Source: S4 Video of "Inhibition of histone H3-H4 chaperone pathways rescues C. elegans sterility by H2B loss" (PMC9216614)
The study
The authors knock out three of the four H2B genes expressed in the C. elegans germline and early embryo (H2B 3KO), and use genetics and live imaging to study how histone supply affects fertility and cell division. UNC-85 is one of two worm homologs of Asf1, a chaperone for histones H3-H4; the unc-85(cas1100) allele changes glycine 111 to arginine.

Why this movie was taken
To follow histone H3 in living one-cell embryos of two genotypes. Left: wild type. Right: H2B 3KO; unc-85(cas1100) quadruple mutant. HIS-74 (an H3) is tagged with GFP at its own gene and shown as a heatmap of fluorescence intensity; no colour key is printed. Spinning-disk confocal, 100X objective, one frame per minute, clock 0 to 24 min. The caption defines 0 min as the first pronucleus meeting; whether the first frame fits this exactly is unsure. No scale bar in the frames.

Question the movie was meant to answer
Where is HIS-74::GFP in the embryo over time, and does its distribution between nucleus and cytoplasm differ between the two genotypes?

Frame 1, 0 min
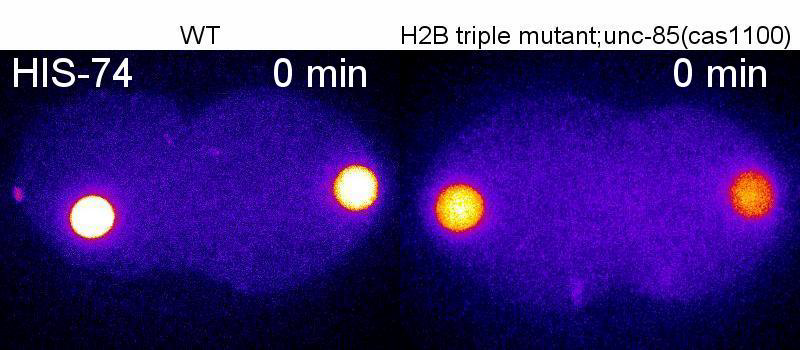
Each one-cell embryo is running on histones loaded by its mother. HIS-74 is a germline-specific H3.3 (PMC6555832), a form of H3 that can enter nucleosomes without DNA replication (PMC7706726). From other systems, Asf1 accompanies H3-H4 toward the nucleus and cooperates with importins, although some H3 may enter unpaired (PMC12933015); H2A-H2B dimers complete each nucleosome. The experiment asks whether scarce H2B, combined with altered UNC-85, changes how HIS-74 is shared between nucleus and cytoplasm. In the study's companion movie, UNC-85 with this substitution stays far more cytoplasmic than normal UNC-85, so altered H3 transport is plausible.

Both zygotes are still before pronuclear meeting, despite the 0 min label: one round pronucleus lies toward each end, and the cortex is drawn in at mid-embryo, the shape of the pseudocleavage furrow that accompanies polarization. In wild type, a small HIS-74 spot at one pole is probably a polar body, which would make the nearer pronucleus the oocyte's and the opposite one the sperm's.

HIS-74 is already strongly concentrated in both wild-type pronuclei, which reach the top of the heatmap, so their true level may be underestimated. The mutant pronuclei also accumulate HIS-74 but less, and unequally, while its cytoplasm looks slightly brighter. That fits weaker import or retention of H3, though one frame cannot separate these from differences in total supply, exact stage or focal plane.

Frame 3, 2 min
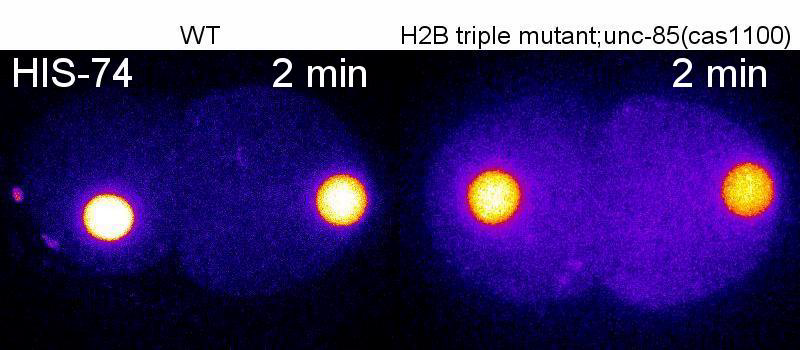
Both zygotes are still loading HIS-74 into their pronuclei as these swell and begin moving inward, most likely during S phase, although replication itself is not visible. Wild-type pronuclei enlarge by roughly a third in estimated volume while their cytoplasm loses about a third of its signal. Import draws on the soluble maternal pool, but two small pronuclei probably cannot absorb that much, so focus or bleaching may add to the loss, unless their true level lies far above the top of the heatmap. The slight drop in brightness of the wild-type pronucleus farther from the polar body could be dilution by swelling or a focus shift.

The mutant pronuclei also grow and gain HIS-74, and the dimmer one closes more than half of its gap, so the earlier inequality was partly a matter of timing or focus. Import is clearly working, yet mutant cytoplasm stays bright, widening the cytoplasmic contrast with wild type. Slower net import, weaker retention on chromatin or a larger H3 supply could each explain this.

The pseudocleavage furrow deepens in both. One mutant pronucleus travels much farther than its partner, probably the oocyte pronucleus being pulled by dynein along sperm-aster microtubules; the wild-type pair moves more evenly.

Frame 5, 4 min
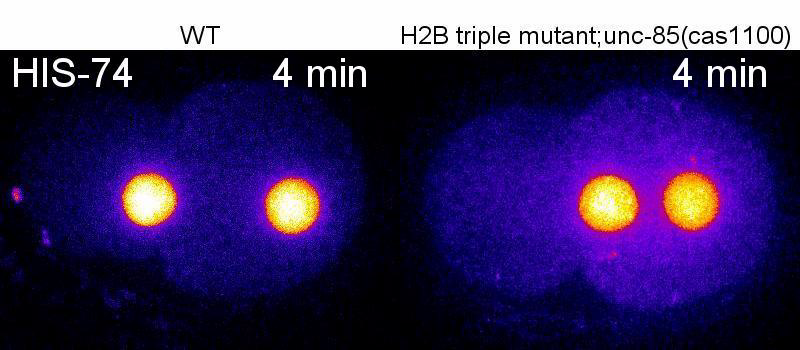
Pronuclear migration speeds up in both zygotes, most of the travel coming in the second minute. In the mutant, the pronucleus at the presumed anterior end covers much more ground than its partner and crosses the pseudocleavage furrow, leaving a narrow gap in the presumed posterior half. That fits dynein pulling the oocyte pronucleus along sperm-aster microtubules, which are unlabelled here. The wild-type pair closes more evenly and remains farther apart, so the two embryos are not exactly matched in stage.

The pronuclei keep swelling slightly. Both wild-type ones now lose a little peak HIS-74 intensity, so dilution by growth is plausible, with bleaching or focus as alternatives. Mutant pronuclei remain dimmer, especially the presumed sperm one.

Mutant cytoplasm still carries more HIS-74 than wild type, but its anterior half dims as the pronucleus leaves. Part of that signal is therefore probably out-of-focus nuclear light, although the dimmer mutant pronuclei cannot easily explain the whole excess.

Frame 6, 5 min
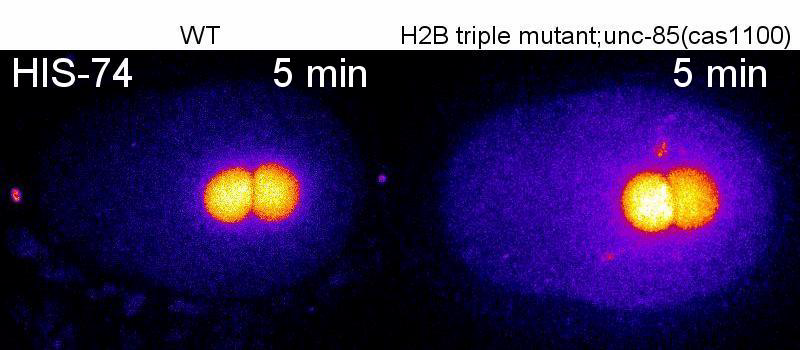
Both zygotes bring their pronuclei together within this minute, so meeting occurs near 5 min on this clock rather than at 0. The presumed oocyte pronucleus does most of the travelling in each, and wild type catches up with a fast final run, as expected if dynein pulls harder once the nucleus is well within the sperm asters. Both pairs meet well into the opposite half, the usual posterior meeting site, which supports the polarity assigned earlier. The pseudocleavage furrow relaxes in both, so cortical contraction and migration still work in the mutant.

HIS-74 dips slightly in both wild-type pronuclei, from dilution, focus or bleaching. The mutant oocyte pronucleus brightens beyond either wild-type one, partly perhaps from overlap with its partner, while the mutant sperm pronucleus stays the dimmest of the four. Mutant cytoplasm still holds more than twice wild type's HIS-74. Import therefore works, but weaker net import, weaker retention and a larger soluble pool all remain possible.

Small HIS-74 patches flank the joined mutant pronuclei, one of them already faint beside the oocyte pronucleus a minute earlier, with no counterpart beside the wild-type pair. They could be stray chromatin or clumped histone.

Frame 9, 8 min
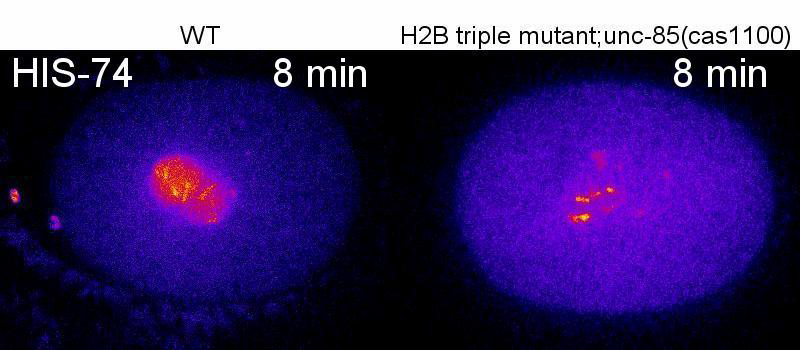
Both zygotes carry their joined pronuclei back to the cell centre, then enter mitosis. The pairs also tilt, most clearly in wild type, probably as dynein pulling on astral microtubules centres and rotates the nucleus-centrosome complex. The extranuclear HIS-74 patch in the mutant travels with its nuclei. The anterior wild-type pronucleus brightens again by 7 min, so its earlier dip was more likely focus than bleaching, while the posterior one of each pair dims.

Between 7 and 8 min, both zygotes lose most of their nuclear HIS-74 signal as the nuclear envelopes become permeable. Condensed chromatin remains, so much of the earlier nuclear signal was soluble H3 held in by import, not nucleosomal H3. Wild type is caught partway, with a diffuse nuclear cloud around its chromosomes. The mutant showed bright threads at 7 min and has now lost its cloud, so it is slightly ahead.

Cytoplasmic HIS-74 nearly doubles in wild type but rises only by about a third in the mutant, so the mutant's cytoplasmic excess narrows from more than twofold to less than twofold. A smaller share of mutant H3 had therefore been held in nuclei, which points to weaker net import or retention. The excess that remains could mean a somewhat larger soluble pool, or less incorporation into chromatin.

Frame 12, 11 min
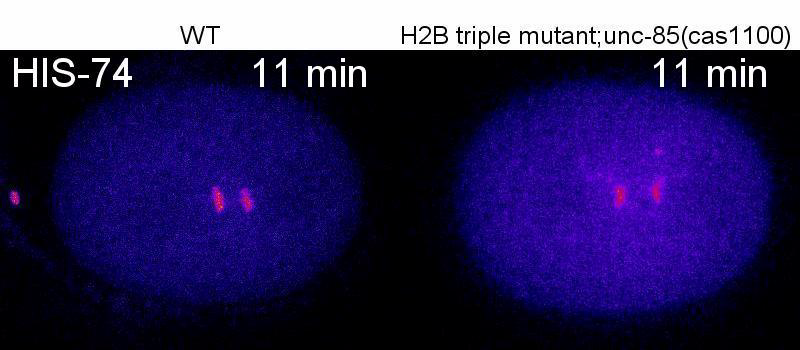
Both zygotes align their chromosomes and split them: chromatin gathers by 9 min, forms a compact metaphase plate at 10 min and separates into two sister sets by 11 min. The mutant sets are slightly farther apart, consistent with its small lead. Both spindles shift posteriorly as anaphase begins, probably because dynein pulls harder on astral microtubules from the posterior cortex.

Wild type loses its remaining nuclear cloud by 9 min. With both soluble nuclear pools now mixed in, mutant cytoplasm holds only about one and a half times wild type's HIS-74, compared with more than twofold before breakdown. Altered sharing between nucleus and cytoplasm thus explains much of the earlier difference; a modestly larger soluble pool could explain the rest, if both embryos are displayed on one scale. Both cytoplasms dim at 11 min while the wild-type polar body does not, so focus is a likelier cause than bleaching. The mutant plate is brighter than wild type's, giving no sign of poor H3 incorporation, though compaction, tilt and focus affect brightness. Dimmer sister sets are expected as each takes half the chromatin.

Faint HIS-74 patches persist beside the mutant plate and separating sets. Similar patches lay beside the nuclei before mitosis, so they need not be unaligned chromosomes, and no chromosome bridge is clearly resolved.

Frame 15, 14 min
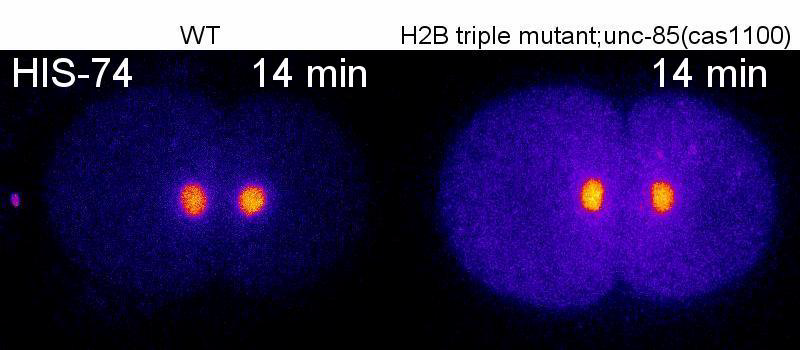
Both zygotes leave mitosis: the sister chromatin sets move apart, a furrow cuts in between them, and the new daughter nuclei refill with HIS-74. Chromatin brightens in the mutant by 12 min but in wild type only at 13 min, so the mutant keeps its small lead in refilling. The furrow does not show that lead: wild-type cortex indents first, on one side, at 12 min, and both embryos are plainly furrowing by 13 min.

By 14 min all four nuclei are rounder, larger and much brighter. DNA replication can at most double the chromatin, so most of this rise probably reflects resealed nuclear envelopes importing soluble H3, with no sign that the mutant's nuclei fail to refill.

Wild-type cytoplasm loses almost half its signal between 12 and 13 min, before its nuclei hold much HIS-74. Their estimated uptake explains only a small part, so focus or bleaching must add; the polar body fades at 13 min too, although it largely recovers. Mutant cytoplasm changes little and stays bright beside nuclei at least as loaded as wild type's, so its cytoplasm again keeps the larger share of H3.

Small HIS-74 spots remain in the mutant's posterior half, outside the nucleus; they could be stray chromatin, but their origin is unclear.

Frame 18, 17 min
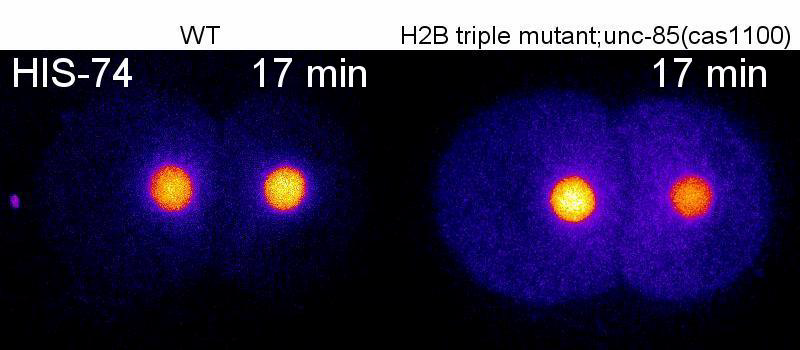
Both embryos have become two cells whose nuclei keep importing maternal HIS-74, probably while replicating DNA, since early worm embryos enter S phase with almost no G1. All four nuclei round up and swell severalfold in estimated volume, yet the wild-type pair and the mutant anterior nucleus also end brighter. Their HIS-74 content therefore rises more than replication's doubling of chromatin could explain, pointing to a growing soluble nuclear pool. The nuclei also move away from the new boundary toward their cell centres, probably drawn by centrosomes and dynein.

Mutant cytoplasm now dims, especially in the anterior cell, but still exceeds wild type. Import draws on it, yet the HIS-74 gained by the nuclei seems too little to account for most of the loss, so bleaching or focus probably contributes. The mutant posterior nucleus is dimmer than its sister from 15 min and loses signal by 17 min, beside brighter cytoplasm. Slower loading there or a focus shift could explain this; wild type shows no such pattern, its posterior nucleus being slightly brighter.

The mutant's small posterior spots are no longer resolved, so stray chromatin remains unproven.

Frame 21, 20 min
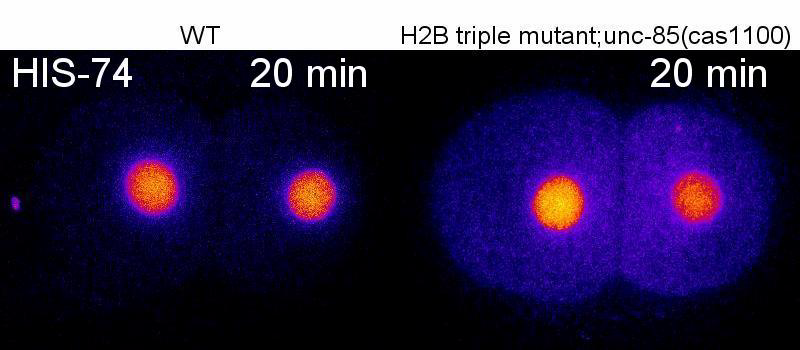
Both two-cell embryos stay in interphase, probably finishing DNA replication, and their nuclei grow faster than their HIS-74 concentration can keep up. Wild-type nuclei swell to roughly 1.6-1.8 times their volume and dim, both only after 18 min. Their estimated HIS-74 content rises by no more than about a third, so growth dilutes it, with little left to import from the nearly dark cytoplasm. The polar body keeps much the same signal, so bleaching is a weaker explanation over these minutes, though focus may contribute.

The mutant anterior nucleus also swells and dims, and the posterior one stays dimmer for all three minutes, so a momentary focus shift is less likely. Unlike wild type, both sit in cytoplasm that still holds plenty of HIS-74, especially posteriorly. Supply is therefore not what holds these nuclei back: net import or nuclear retention probably limits the mutant, in line with its smaller nuclear share before the first mitosis.

All nuclei remain round and uniform, with no condensation. A faint spot near the mutant posterior cell's edge is of unknown origin.

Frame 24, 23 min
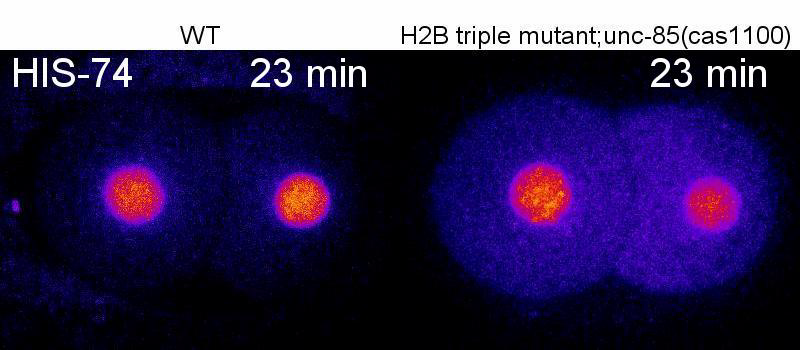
The mutant's anterior cell is starting to condense its chromosomes for the next mitosis. Its HIS-74 turns from an even fill at 20 min to a slightly mottled one at 21 min and bright clumps at 22-23 min, inside a round nucleus that is still swelling and has kept its soluble pool. The other three nuclei show no clear clumps. In normal worm embryos the anterior cell, AB, divides before the posterior P1, so that order survives here, and the mutant's small lead over wild type probably explains why its AB goes first.

The mutant AB nucleus grows about 1.5-fold in estimated volume while dimming, so dilution could explain much of its loss. The mutant P1 nucleus dims with little growth, so focus, bleaching or some net loss is likelier there; the wild-type polar body also fades. Mutant cytoplasm stays well stocked with HIS-74, again suggesting limited net import or retention. Wild-type nuclei also enlarge, by about a quarter, over dark cytoplasm; the anterior one brightens briefly and then dims, probably partly through focus, while the posterior nearly holds its level.

The mutant's faint posterior spot is lost after 21 min, so it gives no firm evidence of stray chromatin.

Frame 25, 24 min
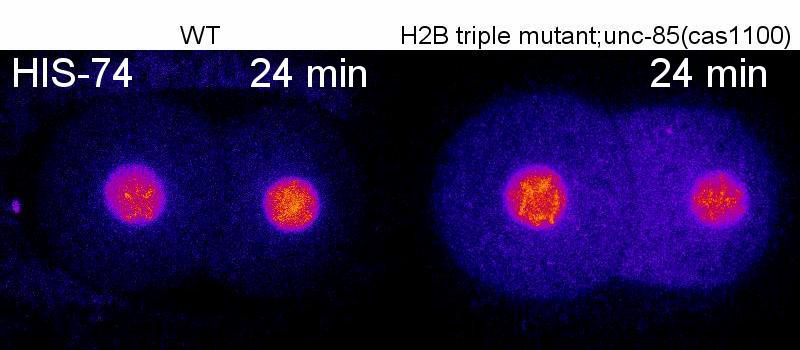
Wild-type AB now joins the mutant's AB in condensing its chromosomes: HIS-74 gathers into clumps inside a dimmer nucleoplasm, one to two minutes after the mutant. Mutant AB has gone further, its clumps sharpening into short, thick threads. Both nuclei stay round with a diffuse HIS-74 fill, so their envelopes still hold in soluble H3, as expected in prophase. Neither P1 nucleus shows threads: both are faintly patchy to a similar degree, perhaps an early stage of condensation. The AB-before-P1 order therefore holds in both embryos.

The mutant cytoplasm, especially in P1, still holds much more HIS-74 than wild type's as the second mitosis nears. The altered partition has thus lasted a full cell cycle, although import and condensation still work. Limited net import or retention, perhaps with a modestly larger soluble pool, fits best. UNC-85 kept in the cytoplasm might hold H3 there, but the movie cannot assign shares to H2B loss and altered UNC-85.

A small HIS-74 spot is visible again near the mutant P1 edge; its origin remains unknown.

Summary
Each embryo runs on maternal H3: nuclei import HIS-74, an H3.3, incorporate some into chromatin and hold the rest in solution until mitosis. Both zygotes began before pronuclear meeting, with pseudocleavage furrows (0-4 min). Their pronuclei swelled, migrated and met posteriorly near 5 min, then centred, probably through dynein.

At 7-8 min the nuclear envelopes became permeable and most nuclear HIS-74 escaped, so much of it had been soluble. Chromosomes aligned by 10 min and separated by 11 min. Cytokinesis followed, and daughter nuclei refilled by 14 min, more than replication could explain, so import resumed. Most brightened until 16-18 min, the mutant posterior nucleus only until about 15 min, then dimmed while swelling. The mutant's AB (anterior) cell condensed its chromosomes at 22-23 min and wild-type AB at 24 min, still inside intact nuclei.

Wild-type cytoplasm became nearly dark at the two-cell stage, more than uptake by its nuclei seems able to explain. Mutant cytoplasm stayed stocked, yet its pronuclear migration, division and condensation proceeded at a similar pace.

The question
HIS-74 is concentrated in nuclei during interphase, spreads through the cytoplasm at mitosis except for the chromosomes, and returns to daughter nuclei. The distribution differs: the mutant keeps more in the cytoplasm, more than twofold wild type at 5-7 min and more at 20-24 min, when focus or bleaching may exaggerate the gap. Its pronuclei start dimmer (0 min), but later nuclei are not consistently so; its AB nucleus is brighter than wild type's at 20 min.

The movie answers location clearly, the genotype difference clearly for this pair, and its cause only partly. When the nuclei release their H3, cytoplasmic signal about doubles in wild type but rises by only about a quarter to a third in the mutant, and the mutant's excess falls to about one and a half times (9-11 min). So a smaller share of mutant H3 had been nuclear, pointing to weaker net import or retention; a modestly larger soluble pool could explain the rest. In the companion movie UNC-85 with the same substitution is itself largely cytoplasmic, so it might hold H3 there. One embryo each, one focal plane, an unknown display scale and no single mutants prevent assigning shares to H2B loss or UNC-85.

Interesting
1. Mutant P1, the posterior cell, has a dimmer nucleus and brighter cytoplasm than AB (about 15-24 min), a pattern not seen in wild type. The two nuclei are similar in size at 17-20 min, so P1 may import more slowly, or soluble H3 may be shared unequally. Moderately sure of the pattern, unsure of the cause. Test: volumetric imaging of many embryos, with photobleaching of each nucleus to measure import.

2. Small HIS-74 patches lie beside the mutant pronuclei at 5-7 min, before mitosis, and move with them; others lie near the chromosomes (8-12 min) and in P1 (20, 24 min). The early ones cannot be first-mitosis segregation errors; they might be meiotic remnants or histone aggregates, which form in fly embryo cytoplasm when the H3 chaperone NASP is missing (PMC13148224). Low confidence, and continuity between them is unproven. Test: image DNA, a second histone and nuclear-envelope markers from meiosis onward.

3. The mutant reaches its second prophase one to two minutes ahead, despite H2B loss, so altered histone supply did not visibly delay this cycle. Low to moderate confidence, because the starting stages differed and wild type began its cleavage furrow at least as early. Test: time S phase with PCNA and mitosis in many embryos, including H2B 3KO and unc-85 alone.

